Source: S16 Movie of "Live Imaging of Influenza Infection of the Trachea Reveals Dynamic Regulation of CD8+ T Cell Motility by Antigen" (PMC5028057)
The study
The authors set up the mouse trachea as a site for live imaging of influenza infection, and measure how virus-specific CD8+ T cells move in the infected tissue on different days after infection.

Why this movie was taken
It is one of a set of higher-resolution (512p) recordings made on days 8 and 9 for a closer view of single cells; this one is day 9. GFP+ OT-I CD8+ T cells (green), whose receptor recognises the OVA peptide SIINFEKL, were transferred into C57BL/6 mice before intranasal infection with X31-OVA-I influenza virus carrying that peptide. The trachea was imaged by multiphoton microscopy in the anaesthetised, ventilated mouse. Only the T cells are shown: the collagen (second harmonic) signal was removed, and no vessels or epithelium are labelled. Single panel. The printed clock runs from 0 to about 24 min 54 s; there are about 28 distinct frames, so roughly 55 s apart (estimated). Scale bar 10 µm. Whether it is a depth projection, and the viewing side, are not stated for this movie.

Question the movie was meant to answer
How do individual CD8+ T cells behave in the infected trachea on day 9, in shape, movement and position over time?

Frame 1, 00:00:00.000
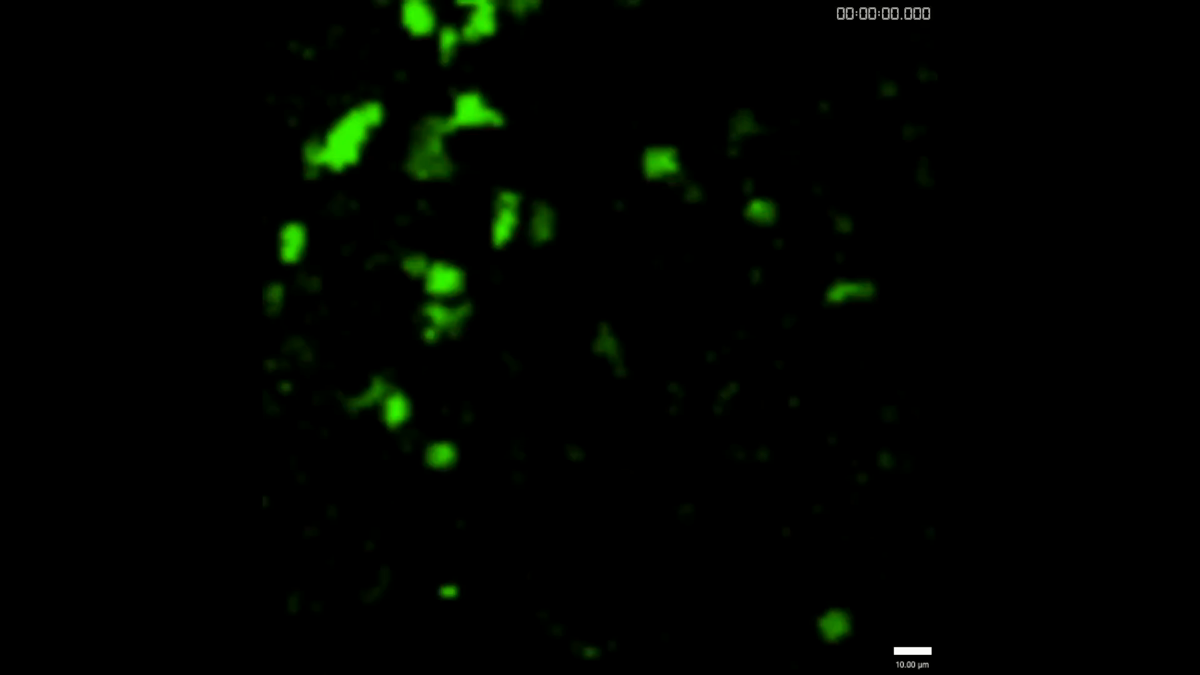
The system is the wall of an influenza-infected trachea, patrolled by effector OT-I CD8+ T cells whose GFP fills the cell and so reports its outline. Their receptor recognises SIINFEKL on H-2Kb, which infected cells, mainly epithelium, and antigen-bearing myeloid cells can display. In other tissues such T cells crawl in an amoeboid way, with an actin-rich front and a trailing uropod; receptor engagement can slow or arrest them while they kill or secrete cytokines. In this trachea model virus is cleared by day 9, and cells largely arrested on day 8 speed up yet stay confined (PMC7444504). The movie therefore asks whether these cells search, linger or stay put once antigen is scarce.

About twenty T cells are already in the tissue, unevenly spread: most sit in one loose group, with scattered single cells elsewhere. That could reflect local chemokine, antigen, a site of entry or simply tissue structure, none of which is labelled. Their shapes are mixed. Some are compact, roughly 7–11 µm across, as expected of a rounded or pausing cell; others are stretched, including a body over 20 µm long that may be two touching cells, and a few carry thin or branched extensions that suggest active protrusion. Fainter cells probably lie deeper or express less GFP. Shape hints at motility, but one frame cannot show who is moving.

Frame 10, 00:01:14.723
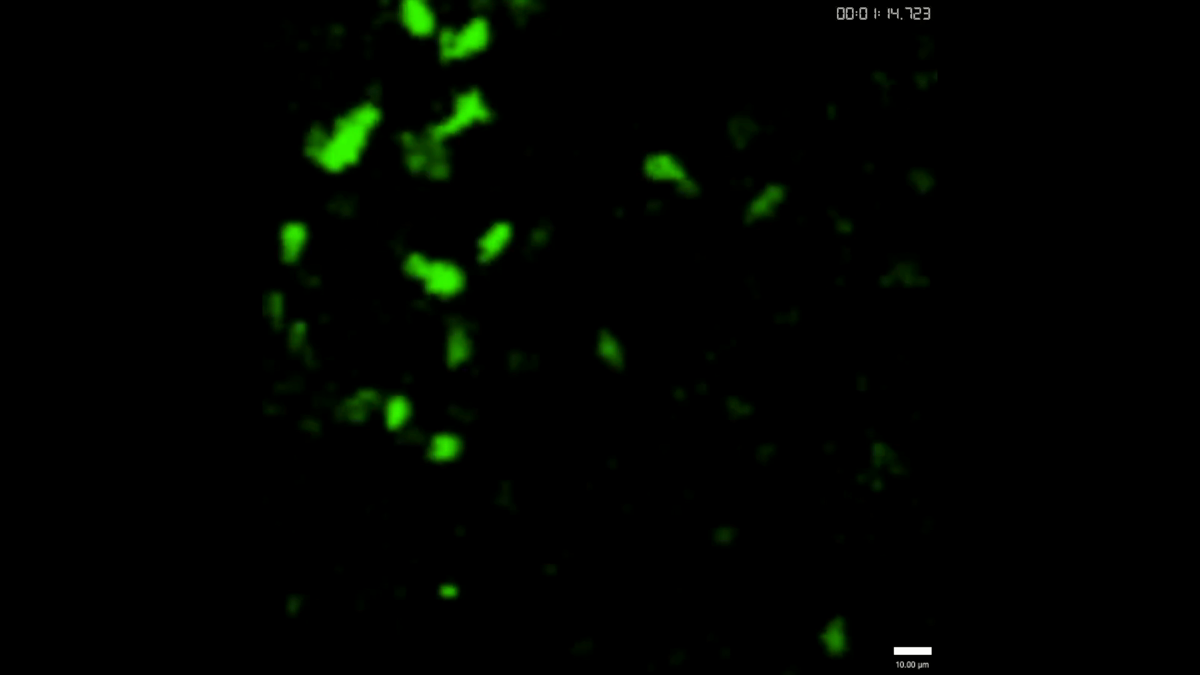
Over this first 75 s the OT-I cells split into two behaviours: some crawl while close neighbours hold their ground. The branched cell in the main group pulls in its extensions, becomes a compact spindle and shifts about 9 µm (7 µm/min), while a nearby elongated cell slides about 6 µm (roughly 5 µm/min). Retraction of side branches into one axis fits a T cell settling on a single actin-rich front. The large elongated body and several compact cells barely shift, so tissue drift cannot explain the movers.

Staying put is not inactivity: the lone compact cell far from the group becomes tapered while moving only about 3–4 µm, and another compact cell, on the sparse side, stretches almost in place. Such cells may be probing, held by antigen or adhesion, or confined by matrix; no target is labelled. The slender cell on the sparse side is no longer recognisable, probably because it moved in depth or travelled far between scans. The smallest bright object, unchanged, may be a cell fragment.

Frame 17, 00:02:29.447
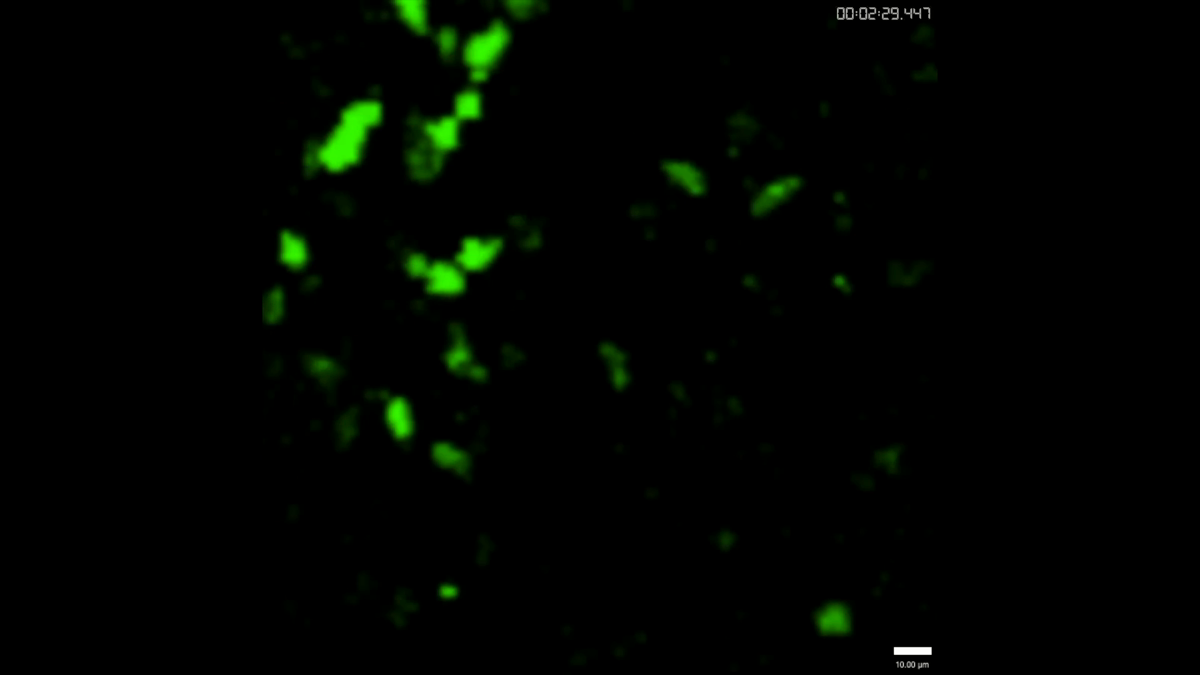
The motile OT-I cells keep advancing in short steps, apparently by protruding and then moving the cell body into the protrusion. On the sparse side, the cell that had a small extension now has its main body there, about 6 µm on, so that extension was probably the leading front. In the main group, a cell with a thin process has become two compact bodies joined at a narrow neck. One cell may be pouring its contents through a tight gap, with the stiff nucleus resisting, or two cells previously overlapping may be separating; GFP alone cannot decide.

Another spindle cell travels about 5–6 µm, roughly 4–5 µm/min, until it touches the stationary rounded cell, keeping a pointed rear like a uropod. Both may be drawn to one antigen-bearing target, or the meeting may be chance. The large elongated body still holds its place. The distant lone cell rounds up and shifts about 5 µm, but this takes it back to within 1–2 µm of where it began, so it is exploring around one spot rather than crawling away.

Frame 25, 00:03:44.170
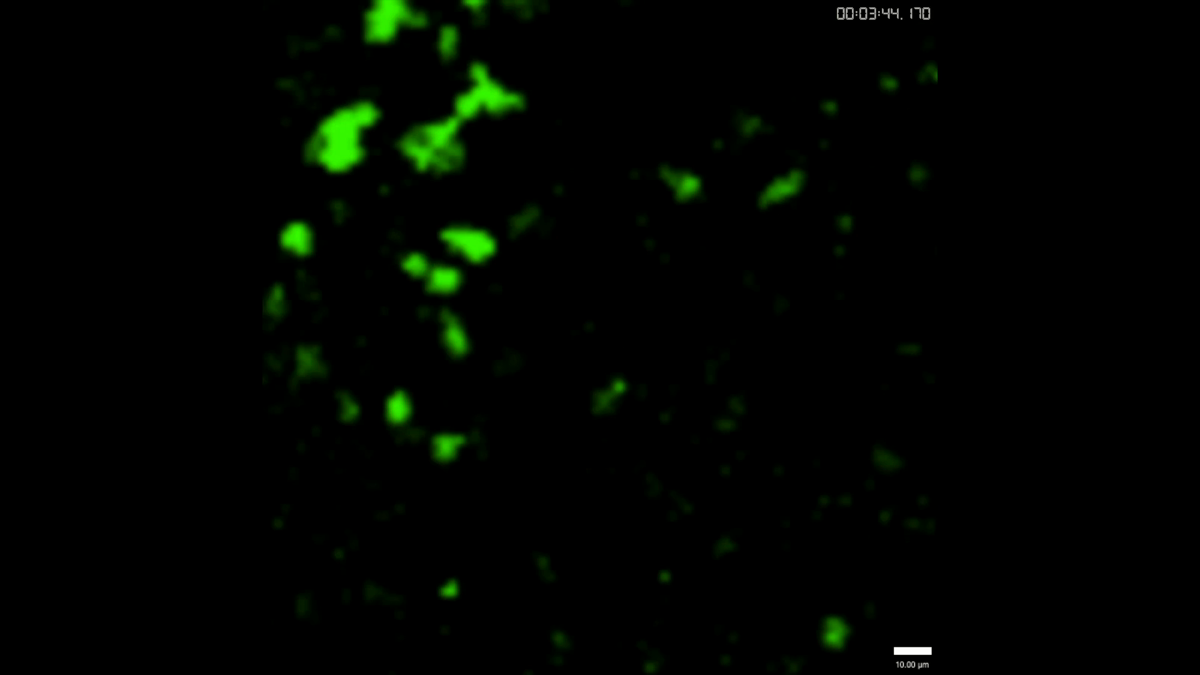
The fastest OT-I cell so far crosses open space to join its neighbours, showing that day 9 tissue still permits real locomotion. The bright cell at the upper edge of the group appears to travel about 12 µm (near 10 µm/min), ending branched against a compact cell that barely moves. Several protrusions at once suggest it is probing or choosing a new front.

Just beyond, the body at the narrow neck spreads as bright strands across the dimmer cell beside it, while a thin link to the compact cell persists. One T cell is probably crawling over another, or over an unlabelled target; overlap in depth could look the same.

Lower down, the cell touching the stationary rounded cell draws away, swapping its outward point for one on the opposite side. That contact was therefore brief, weakening the idea of a shared antigen-bearing target. Another branched cell again resolves into a spindle and advances about 5 µm. The large elongated body reshapes but stays put, consistent with retention rather than inactivity.

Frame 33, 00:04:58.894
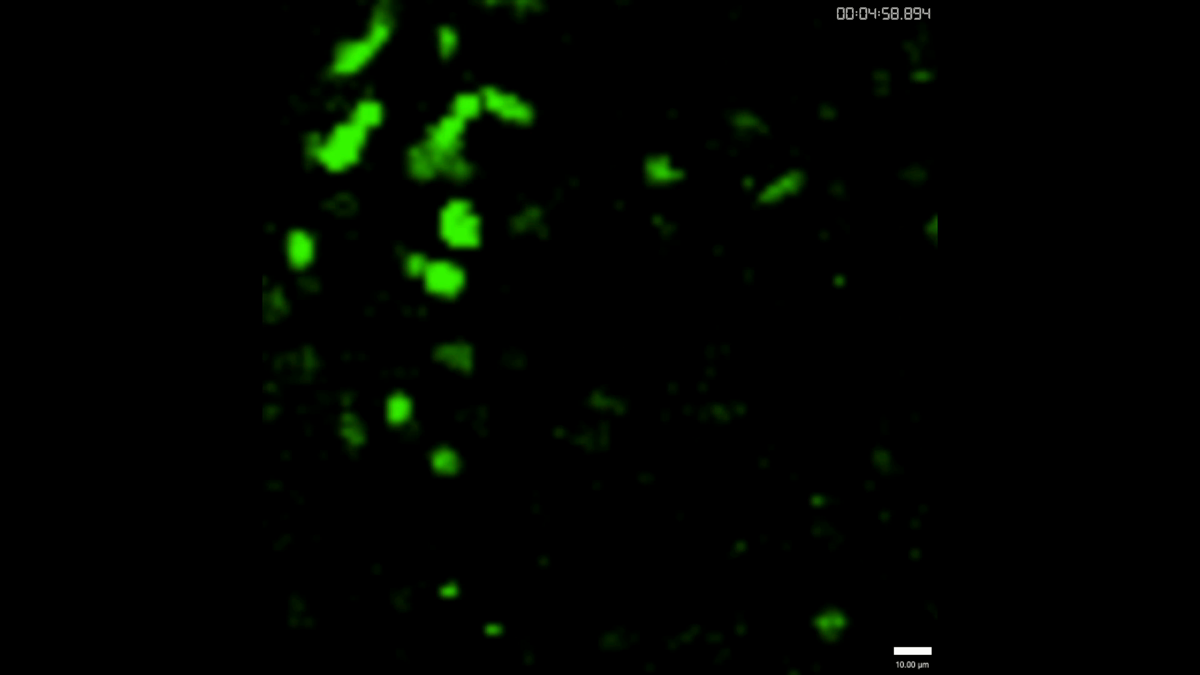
OT-I cells keep changing partners: one contact breaks open as another cell arrives. The branched cell against the compact cell withdraws its spare protrusions, becomes a single spindle and shifts about 5 µm outward, leaving only a narrow touch. So the branching was probably brief probing before one actin-rich front won. The compact cell has not moved. The strands spread over the dimmer cell gather into a thick column toward it, as expected if one T cell hauls its body together after crawling across.

At the field edge, a cell that has been partly in view since the start pulls further into the field at full stretch, over 20 µm long, its body about 10–11 µm on (roughly 8–9 µm/min). On the sparse side, another moves about 7–8 µm into its faint process, so that process now looks like a front rather than a tail. The move also takes it back to its position at the start, a reversal; its slender neighbour stays still, ruling out drift.

Other cells round up after losing their points, yet still shift 4–6 µm, so rounding here is not arrest. The large body develops a waist and rounded lobe in place, favouring two touching cells, though one squeezed cell remains possible.

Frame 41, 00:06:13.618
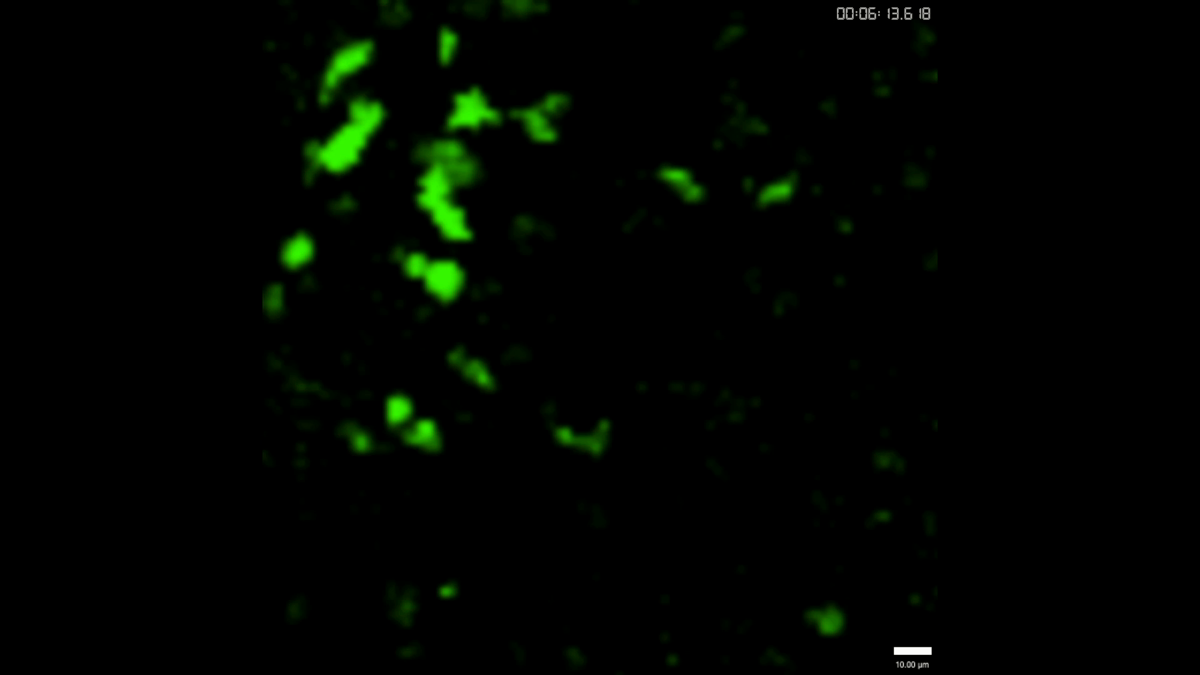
OT-I cells keep crawling and exchanging neighbours, and the bright chain in the main group breaks apart. The compact cell at its top is replaced by a star with several points, and the column leading from it to the dimmer cell disappears. The star covers about 90 µm², roughly twice the 40–46 µm² of the compact cell alone, so it more probably holds two overlapping cells, the column's cell having drawn back onto the compact one, than one cell waking up. Below, the blocky body gives way to a stretched shape about 20 µm long that reaches the dimmer cell. The column's cell crossing the dimmer cell to join that shape remains possible, so the earlier picture of one cell hauling itself together is unsettled.

The outward spindle branches again after moving about 9 µm, suggesting repeated cycles of probing. Lower down, a rounded cell moves about 9 µm (7 µm/min) to touch a stationary compact cell, so contacts may recur. The sparse-side cell reverses again, moving about 6 µm back toward its slender neighbour, so neither end is a fixed front and it retraces its own path. The large elongated body and rounded pair still hold their places, consistent with local retention.

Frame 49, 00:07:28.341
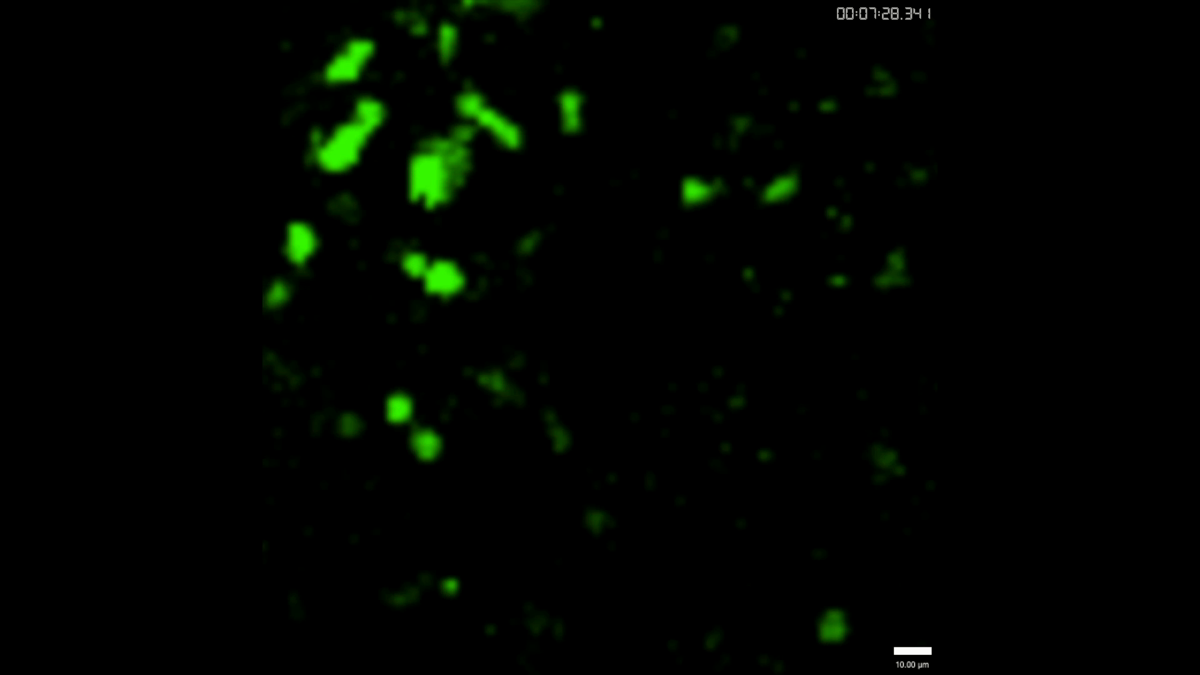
The OT-I cells in the chain now go separate ways, and the star opens out. It becomes a rounded lobe where the compact cell sat, with a straight process reaching about 20 µm end to end. Together lobe and process cover about 120 µm², far more than the 40–46 µm² of the compact cell before the star formed, so two touching cells, one sliding outward from the other, fit better than a single cell whose body lags behind a narrow neck. The stretched cell below withdraws its far end and gathers against the dimmer cell, its centre shifting about 8–9 µm, so it behaves as if hauling itself forward.

The outward branched cell again becomes a single short rod and moves about 8 µm (6 µm/min), repeating its probe-then-advance cycle. Lower down, the newly formed contact opens as the visitor rounds up, so it too was brief. Two slender cells nearby fade while shifting about 6–7 µm, probably crawling out of focus, since stationary neighbours stay bright. The rounded pair and the large waisted body still hold their places.

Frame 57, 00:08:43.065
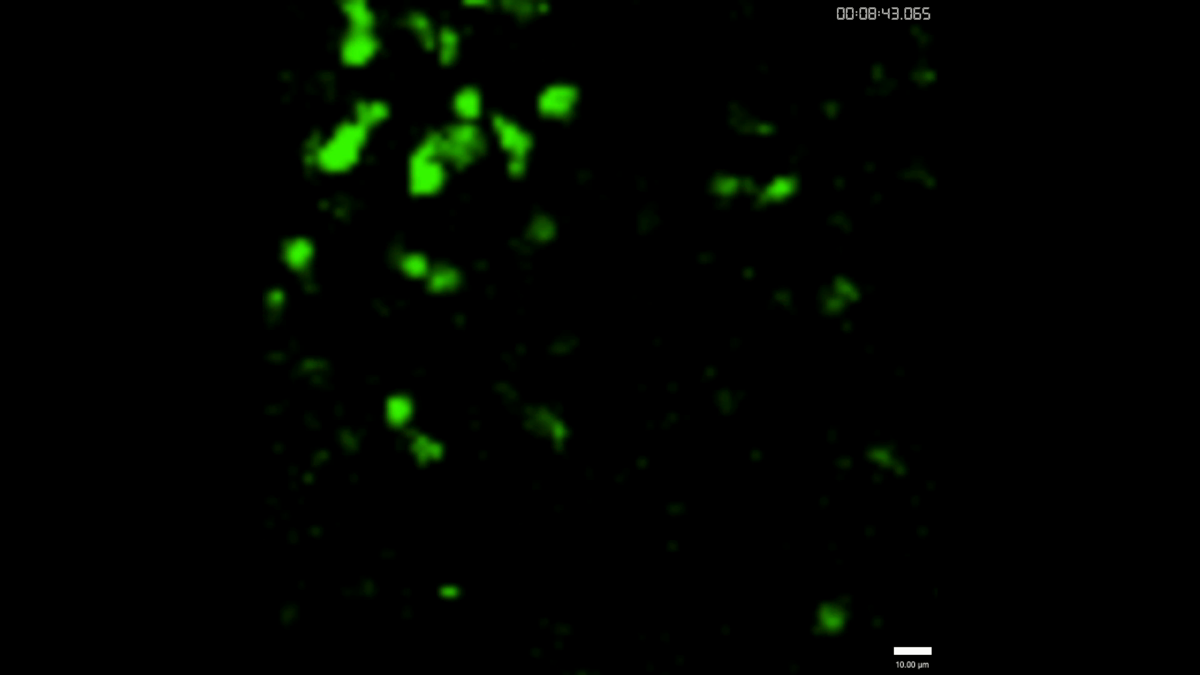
The OT-I cells go on separating and re-contacting, and one ambiguous shape is settled. The rounded lobe and straight process at the top of the chain are now two cell-sized bodies with a clear gap: the lobe stays where the compact cell has sat since the start, while the other bends and shifts about 5–6 µm. Two touching cells therefore fits, and the compact cell was a resident visited by a crawler. Below, a cleft opens between the bright cell and its dimmer neighbour, leaving one arm joining them, probably as adhesion is peeled away.

The outward rod stops advancing, becomes plump and shifts about 4 µm back, so its persistence is limited. On the sparse side, the crawler moves another 8 µm (about 7 µm/min) and nearly reaches the slender cell, which has not moved; a faint link suggests first contact. The large waisted body stays anchored while its smaller lobe thins and forks. The rounded pair also holds, though one partner dims, perhaps shifting in depth.

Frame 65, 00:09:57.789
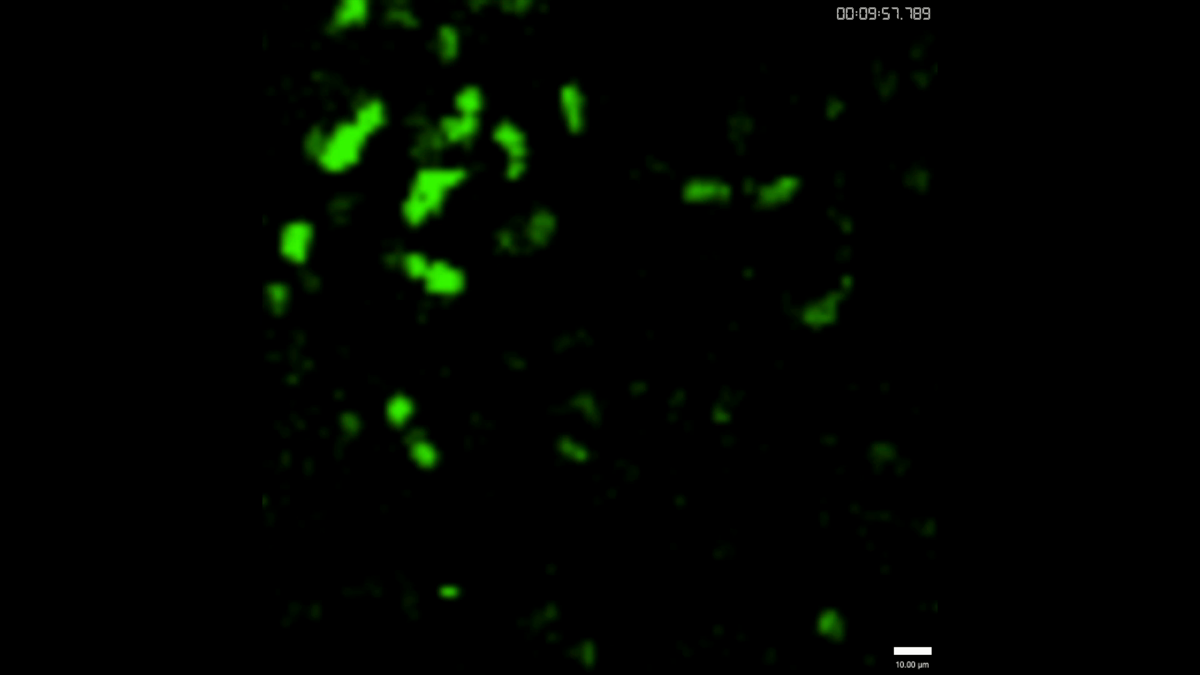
The bright OT-I cell in the main group finally breaks free of its dimmer neighbour. Its centre shifts about 5 µm away (roughly 4 µm/min), and the arm that joined them now ends as a free point facing back, so it probably was the last adhesion, dragged behind as a tail. The dimmer signal divides: a small brighter body now touches the stationary lobe, leaving only a faint patch, so it may have held two overlapping cells.

Contacts elsewhere are just as temporary. On the sparse side, one of the two cells that nearly met lengthens to about 12 µm and moves 6 µm off while its partner holds still. Further out, a cell advances about 6–7 µm, leaving a thin process toward its former place, which may be a dragged uropod or a second end still exploring. The plump outward cell again becomes a slender rod.

The large waisted body stays anchored and its forked lobe thickens. In the rounded pair, the dimmed partner brightens in place, supporting a shift in depth rather than departure.

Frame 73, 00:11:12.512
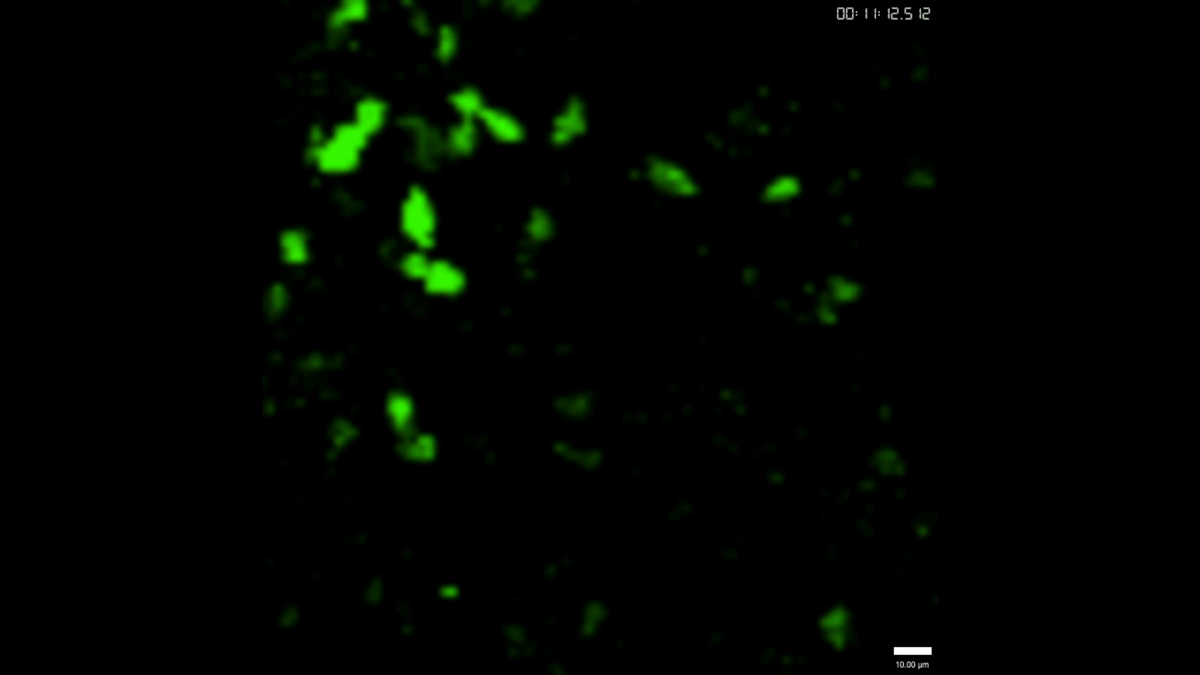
The OT-I cells remake contacts they had only just broken. The bent cell that left the stationary lobe straightens into a teardrop, shifts about 6–7 µm and touches the lobe again with its narrow end. The bright cell that broke free pulls in its arm, which fits a retracting tail. It becomes a spindle, and its centre moves another 7 µm (5–6 µm/min) until its tip nearly meets the stationary rounded pair. These returns could mean a shared attraction or simply short paths in crowded tissue.

On the sparse side, the departing cell speeds up, moving about 10 µm (8 µm/min) with its tapered end pointing back toward the partner, which again holds still. Further out, a cell gathers itself back along its thin process, about 5–6 µm, to within about 1 µm of its place at 08:43. It has reversed, so the process behaved as a new front as readily as a tail.

The outward rod branches again, shifting only about 4 µm. The large waisted body remains in place.

